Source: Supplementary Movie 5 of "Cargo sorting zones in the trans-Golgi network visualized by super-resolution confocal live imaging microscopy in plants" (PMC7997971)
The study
The authors use fast, high-resolution spinning-disk confocal microscopy (SCLIM) on living Arabidopsis thaliana roots to examine where proteins of the trans-Golgi network (TGN) sit and how they behave over time. The TGN is the compartment that sorts proteins towards the plasma membrane or the vacuole.

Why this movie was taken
It follows clathrin, a vesicle coat protein, in relation to the Golgi and the TGN. The cell is an epidermal cell in the root elongation zone of a 7-day-old transgenic seedling; no treatment is mentioned. Cyan is ST-iRFP (trans-Golgi cisternae), yellow is GFP-SYP61 (a SNARE protein, TGN marker) and magenta is CLC2-mKO (clathrin light chain 2). It is a single panel: deconvolved 3D reconstructions from z-stacks about 2–3 µm deep, with x and y axes drawn at lower left. There are 9 frames, 6.4 s apart, with the printed clock running from 0.0 to 51.2 s. Scale bar 1 µm. A white arrowhead added by the authors points to a structure to follow.

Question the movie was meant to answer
How do the Golgi, TGN and clathrin signals change in position, shape and intensity relative to one another over time?

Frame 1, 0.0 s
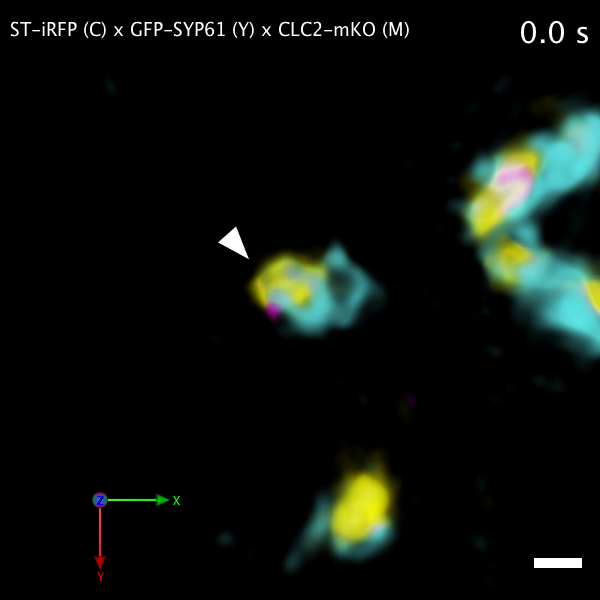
Root epidermal cells in the elongation zone secrete heavily, and their many mobile Golgi stacks supply the TGN with cargo to be sorted to the plasma membrane or vacuole. ST-iRFP labels the trans-Golgi cisternae, and GFP-SYP61 marks the TGN through a SNARE that helps its membranes fuse. CLC2-mKO reports clathrin, which works with adaptors such as AP-1 to bud vesicles from the TGN. From other work, plant TGN forms on the trans side of a Golgi stack and can later detach as an independent compartment. The movie asks whether clathrin is a fixed part of this membrane or comes and goes as the TGN matures.

At the start, every prominent TGN still touches Golgi membrane. The arrowed TGN is an uneven, mesh-like cap on one side of its ST-labelled cisternae, and clathrin sits in one small spot at its edge, covering only a fraction of the membrane. A neighbouring TGN carries a broader clathrin patch within its SYP61 signal, while the TGN on a third Golgi is compact and SYP61-rich with almost no clathrin. Clathrin loading therefore differs between TGNs, perhaps because they are at different stages, but one time point cannot establish an order.

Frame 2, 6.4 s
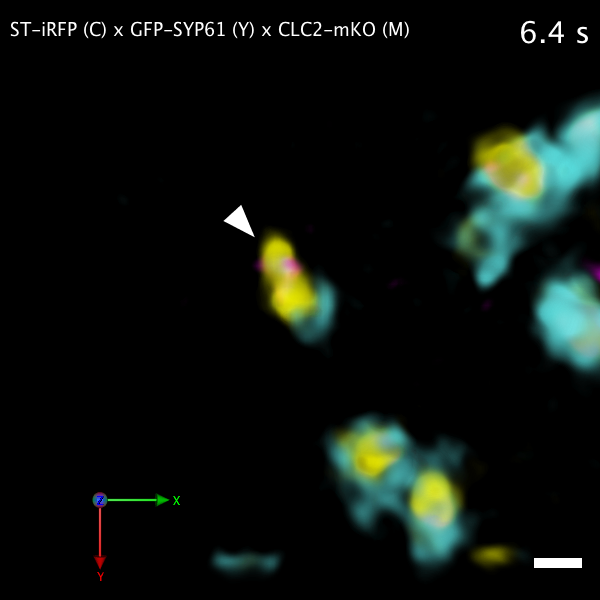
The arrowed TGN is extending away from its Golgi while keeping a foothold on it. Its SYP61 membrane has changed from a mesh-like cap into a two-lobed body nearly 2 µm long, with only the basal lobe still against ST-labelled cisternae. Much less of those cisternae is visible, so the stack has probably turned or partly left the thin imaged volume; some of the apparent stretching could be the same rotation.

Clathrin now sits as small spots at the narrowing between the lobes, not at the Golgi-facing edge. Either the earlier spot was carried along as the membrane reshaped or a new coat assembled; 6.4 s between frames cannot separate these. The neighbouring TGN's broad clathrin patch has shrunk to faint specks although SYP61 remains. Coats may have left without the TGN dissolving, but this Golgi–TGN group has also shifted and changed outline, so its coated face could have turned away.

Below, two Golgi–TGN pairs lie where one was prominent. Actin–myosin transport probably brought in at least one, since Golgi stacks move micrometres within seconds.

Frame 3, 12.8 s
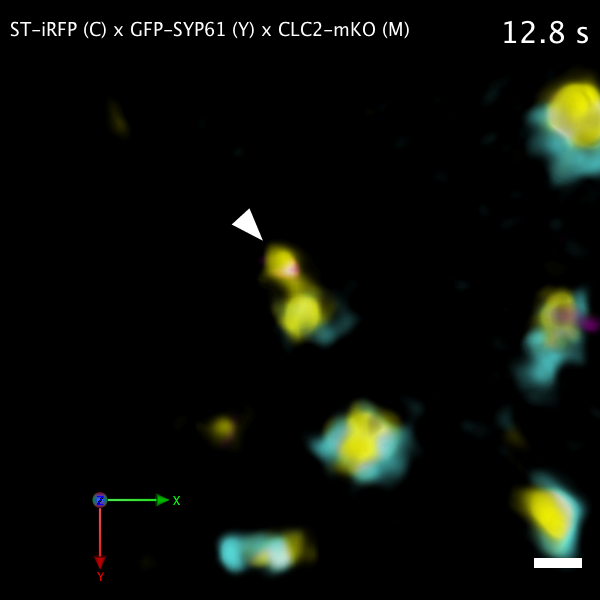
The arrowed TGN is dividing its membrane into two domains, and clathrin is staying with the one farther from the Golgi. The SYP61 body is now two rounded lobes joined by a neck. The lobe centres are still only about 1 µm apart, much as before, so what has changed is the constriction between them. The neck is about half a micrometre wide and keeps roughly two-thirds of the lobes' peak SYP61 brightness, so the two domains are probably still one continuous membrane. This deeper waist makes real remodelling likelier than rotation alone. The basal lobe still touches the faint ST-labelled cisternae, while the smaller distal lobe carries clathrin on its neck-facing side. Clathrin might be helping to shape or sort membrane there, but its position alone does not show that it drives the constriction.

Elsewhere, a small SYP61 body with a trace of clathrin has appeared without visible ST, so it could be a Golgi-independent TGN or a fragment of one. A TGN to the right has clathrin within its SYP61 ring and a separate clathrin spot beside it. Several Golgi–TGN pairs have shifted by micrometres, so matching these neighbours across frames is uncertain.

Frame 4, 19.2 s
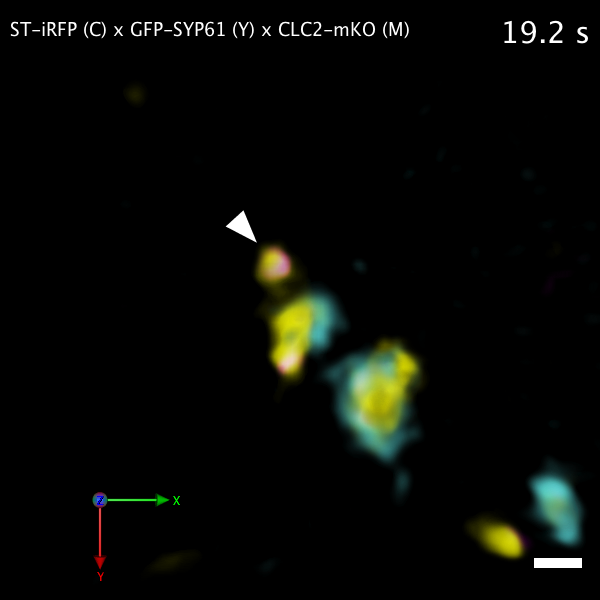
The arrowed TGN is close to releasing its distal domain. The SYP61 neck has faded from about two-thirds to about a fifth of the lobes' brightness, and the lobe centres have moved from about 1.0 to 1.5 µm apart. A dim tubule could still join them. Clathrin now covers much of the distal lobe's side while its SYP61 signal has fallen by roughly a third, so this fragment is becoming relatively clathrin-rich. The clathrin signal has risen since 12.8 s but only to about what this end of the TGN carried at 6.4 s, so net coat growth is uncertain; rotation bringing the coated face into view could explain the rise.

The basal TGN stays against its Golgi and has lengthened into an uneven, mesh-like body. A second clathrin spot now sits at its end away from the neck, so clathrin is not confined to the departing domain and may mark several budding sites. The ST-labelled cisternae are prominent again, supporting the idea that the stack had turned or partly left the imaged volume.

At lower right, a SYP61 body with clathrin at its edge now lies apart from ST-labelled cisternae. It may have detached from the pair seen there earlier, but organelle movement makes that match uncertain.

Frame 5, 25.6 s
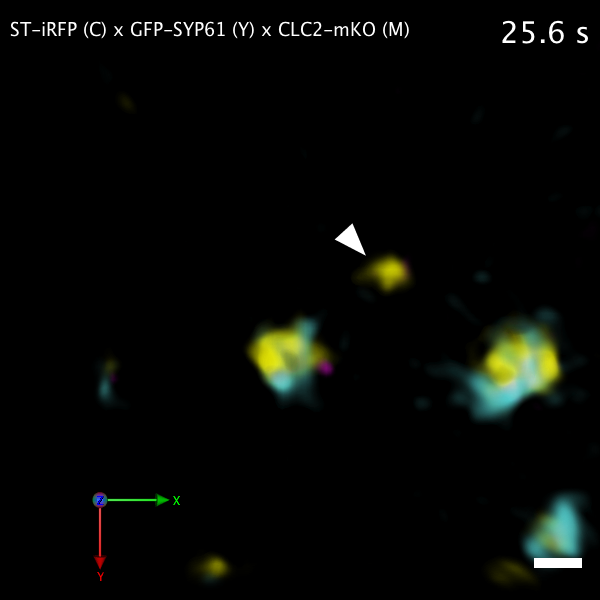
The arrowed TGN domain has become an independent TGN: SYP61 membrane with no appreciable ST signal, about 2.8 µm centre to centre from the nearest Golgi-associated TGN and with no visible bridge. Its total SYP61 signal closely matches the distal lobe's at 19.2 s, which fits their being the same body as the authors' arrowhead implies. If so, it moved roughly 2.4 µm in 6.4 s, about 0.4 µm/s. That speed suggests transport, probably actin–myosin based, rather than diffusion. The faint tail trailing the body could be a stretched tubule, perhaps a remnant of the broken bridge; the scission itself fell between frames.

Clathrin on this TGN has fallen to a trace at its edge, less than a tenth of the lobe's earlier signal, while SYP61 is unchanged. Coats may have come off or left as vesicles, although rotation could hide some, or the match to the lobe could be wrong.

The Golgi that probably stayed behind keeps a substantial SYP61 TGN, although a second Golgi lay close by at 19.2 s and could be the one seen here. A discrete clathrin spot sits at the tip of its dim SYP61 extension, barely overlapping SYP61, as a budding site or newly released coated vesicle might.

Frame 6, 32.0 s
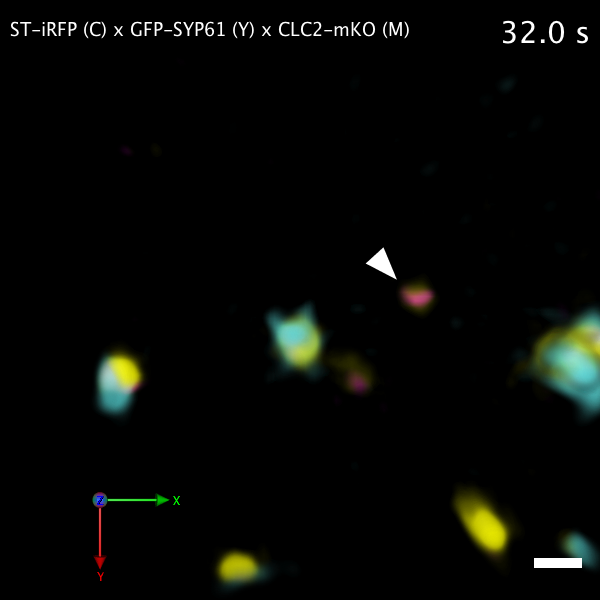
The independent TGN has become smaller and clathrin-rich. Its SYP61 signal has dimmed and contracted to a body about 0.7 µm across, while clathrin has grown from an edge trace to cover most of it. Drifting out of the imaged volume should dim both markers, so their opposite changes favour coat assembly as SYP61 membrane is lost, perhaps into vesicles or tubules; a rotating, one-sided coat could still contribute. The body moved about 0.8 µm, slower than before.

The neighbouring Golgi appears to be shedding a second fragment: its dim SYP61 extension now lies about 1.5 µm away, almost separate, with clathrin still at its far side. That argues against my earlier suggestion of a single released vesicle, since the clathrin is still attached to SYP61 membrane.

Clathrin does not simply follow independence. Toward the lower right, an elongated SYP61-rich TGN lacks both ST and visible clathrin, so free TGNs probably differ in age or cargo, or load coats intermittently.

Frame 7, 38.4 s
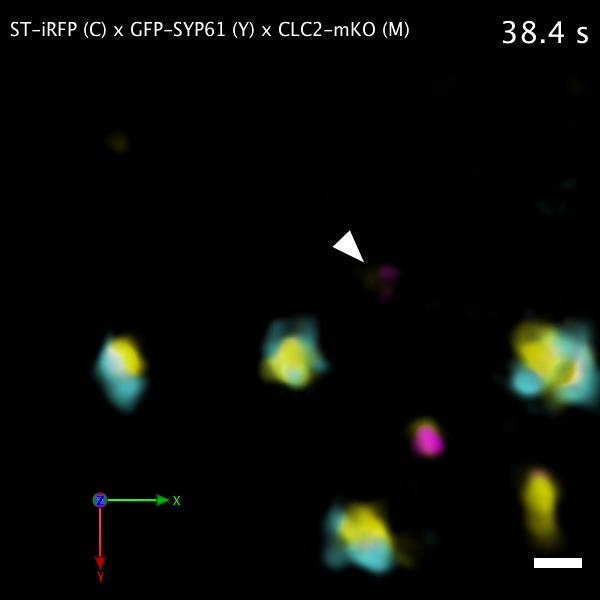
The independent TGN appears to be breaking up into small clathrin-bearing pieces. Its SYP61 signal is down to about a tenth and lies beside, not under, the clathrin, which has split into two faint specks but keeps nearly half its signal. SYP61 is therefore being lost faster than clathrin, as expected if the last membrane were being consumed as coated vesicles. Both markers did dim, however, so drift out of the thin imaged volume remains a serious alternative, especially if the coated side left last. The body also moved about 0.8 µm, back close to where it lay at 25.6 s, so it is jostling locally and not being carried steadily away. The split pattern favours fragmentation but does not prove it.

Another body is now strongly clathrin-rich, with only a thin SYP61 rim and no ST. It may be the fragment shed by the middle Golgi, whose dim extension is gone; that would require about 2 µm of travel and much more clathrin, so it could instead have arrived from another depth.

The elongated free TGN, if it is the same one, now has a little clathrin at one tip while staying SYP61-rich. This fits clathrin loading after independence, though rotation could have exposed an existing patch.

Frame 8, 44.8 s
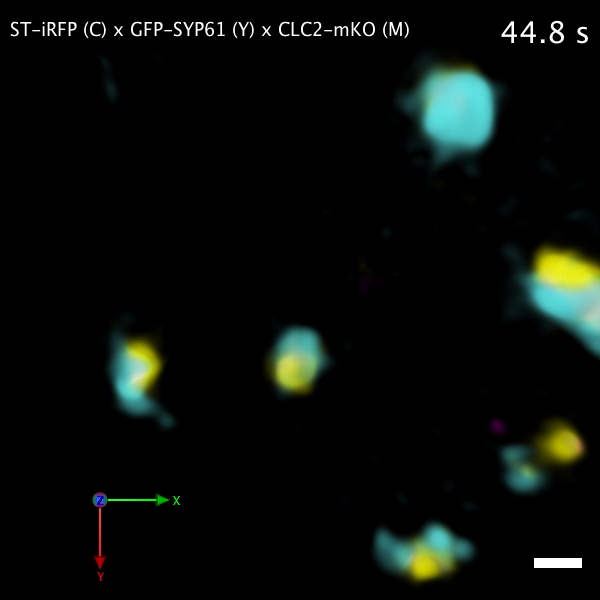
The independent TGN has all but disappeared: SYP61 is barely detectable and clathrin is a very faint speck within about 0.4 µm of its last position. This continues the joint fading of the last interval and fits the remaining membrane dispersing as coated carriers, with the coats then coming off. Staying nearly in place argues against rapid sideways transport, but slow drift in depth would look the same.

The second clathrin-rich body is gone too. A small clathrin spot without visible SYP61, about 1.4 µm away, could be its remnant or a released coated vesicle, though so large a loss in 6.4 s could equally mean the body left the imaged volume.

The elongated SYP61-rich TGN has probably moved and rounded up, keeping clathrin at one edge. Small ST-labelled cisternae with a small SYP61 patch of their own now lie beside it, so my calling it free is less secure: a Golgi may have been hidden at another depth, or has just arrived. Most Golgi-associated TGNs remain SYP61-rich with little distinct clathrin. The exception is a large Golgi that has just come into view, whose ST-labelled cisternae show almost no SYP61; its TGN is probably hidden behind the stack or outside the imaged depth.

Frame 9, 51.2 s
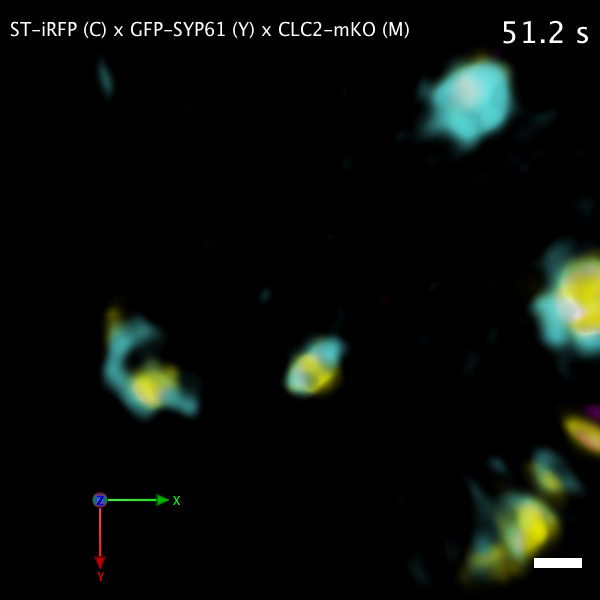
The independent TGN has completed its disappearance: SYP61 is no longer detectable where it last lay, and the only clathrin nearby is a speck near background, about 0.5 µm away. From first appearing separate to vanishing took roughly 25 s. Clathrin enrichment as SYP61 declined, then loss of both, fits consumption into coated carriers, but movement out of the imaged depth remains possible.

The Golgi-associated TGNs persist. At left, ST-labelled cisternae curve around a SYP61 body, with a second small SYP61 patch at their far end; the stack may have turned, or its TGN may occupy two domains.

At lower right, the elongated SYP61-rich TGN carries clathrin along one side, beside a separate clathrin spot. The small Golgi nearby has its own SYP61 patch and a clear gap from this body, so my earlier reading of a free TGN regains support. Overall, clathrin appears to load and leave TGN membrane dynamically, not remain as a fixed component.

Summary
In these root cells, the TGN receives cargo from the trans-Golgi, and clathrin forms vesicles on it whose destination is still debated. At 0.0 s the arrowed TGN, marked by SYP61, capped its ST-labelled cisternae with one clathrin spot at its edge. From 6.4 to 12.8 s it became two lobes, the basal one against the Golgi and the distal one carrying clathrin, joined by a narrowing but still substantial neck. By 19.2 s the neck had faded to about a fifth of the lobes' brightness and the lobe centres had moved from about 1.0 to 1.5 µm apart. By 25.6 s an SYP61 body without appreciable ST stood apart. Its SYP61 signal matches the distal lobe's, but its identity rests on the authors' arrowhead, because scission and a jump of about 2.4 µm fell between frames. SYP61 membrane remained on the Golgi that was probably its parent. Clathrin on the free TGN was only a trace at 25.6 s but covered most of it at 32.0 s as SYP61 fell by more than half. At 38.4 s SYP61 was down to about a tenth of its 32.0 s value while clathrin kept nearly half, split into specks; no SYP61 was detectable by 51.2 s. Dispersal into coated carriers would explain this, as could drift out of the imaged depth.

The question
The movie answers this partly. SYP61 membrane and ST-labelled cisternae start in contact, then part of the TGN separates (0.0–25.6 s) while other TGNs stay Golgi-associated. Clathrin occupies small, changing domains of SYP61 membrane and varies independently of it: the opposite changes between 25.6 and 32.0 s are the clearest evidence, and the clathrin-rich body with a thin SYP61 rim at 38.4 s is a second example. The authors' companion movie of SYP61 and clathrin shows a similar course at 4.4 s intervals: a clathrin-bearing portion leaves a TGN, loses SYP61 while keeping clathrin over 8.8–22.0 s, then is gone from view, and the TGN left behind has almost no clathrin. Clathrin is therefore not a fixed TGN component. Whether the free TGN ends as clathrin-coated vesicles remains unproven, because 6.4 s gaps, the thin volume and rotation obscure scission, identity and loss. Nor does the movie show where carriers go: Golgi-independent TGNs are thought to make uncoated secretory vesicles, and AP-1/clathrin vesicles may return material to earlier membranes (PMC9402974).

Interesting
1. The arrowed TGN seems to divide, leaving SYP61 membrane on its Golgi, and a neighbour appeared to shed a fragment at 32.0 s. A Golgi might release TGN portions repeatedly. In the companion movie what looks like one TGN does so twice, about 75 s apart, regaining SYP61 in between. Confidence is moderate for division and for repetition. Photoconverting SYP61 on one Golgi and following it in deeper, faster volumes would test this.

2. Clathrin on the distal domain was similar at 6.4 and 19.2 s, almost absent at 25.6 s, and back at 32.0 s as SYP61 declined. This could mean repeated coat assembly, with SYP61 leaving or being excluded before the final carriers form. Confidence is low to moderate, since rotation or a mistaken match at 25.6 s could mimic the loss. Sub-second imaging with AP-1 and a secretory cargo, and adaptor mutants, would test it.

3. Separation coincided with movement of about 0.4 µm/s and a tail-like extension. Actin–myosin pulling might help break the bridge. Confidence is low: transport could simply follow scission, and TGN detachment is also reported to need TGNap1, a likely microtubule linker (PMC9402974). Imaging actin and microtubules during separation, and comparing its frequency after brief latrunculin B treatment, in myosin XI mutants and in tgnap1 mutants, would test this.

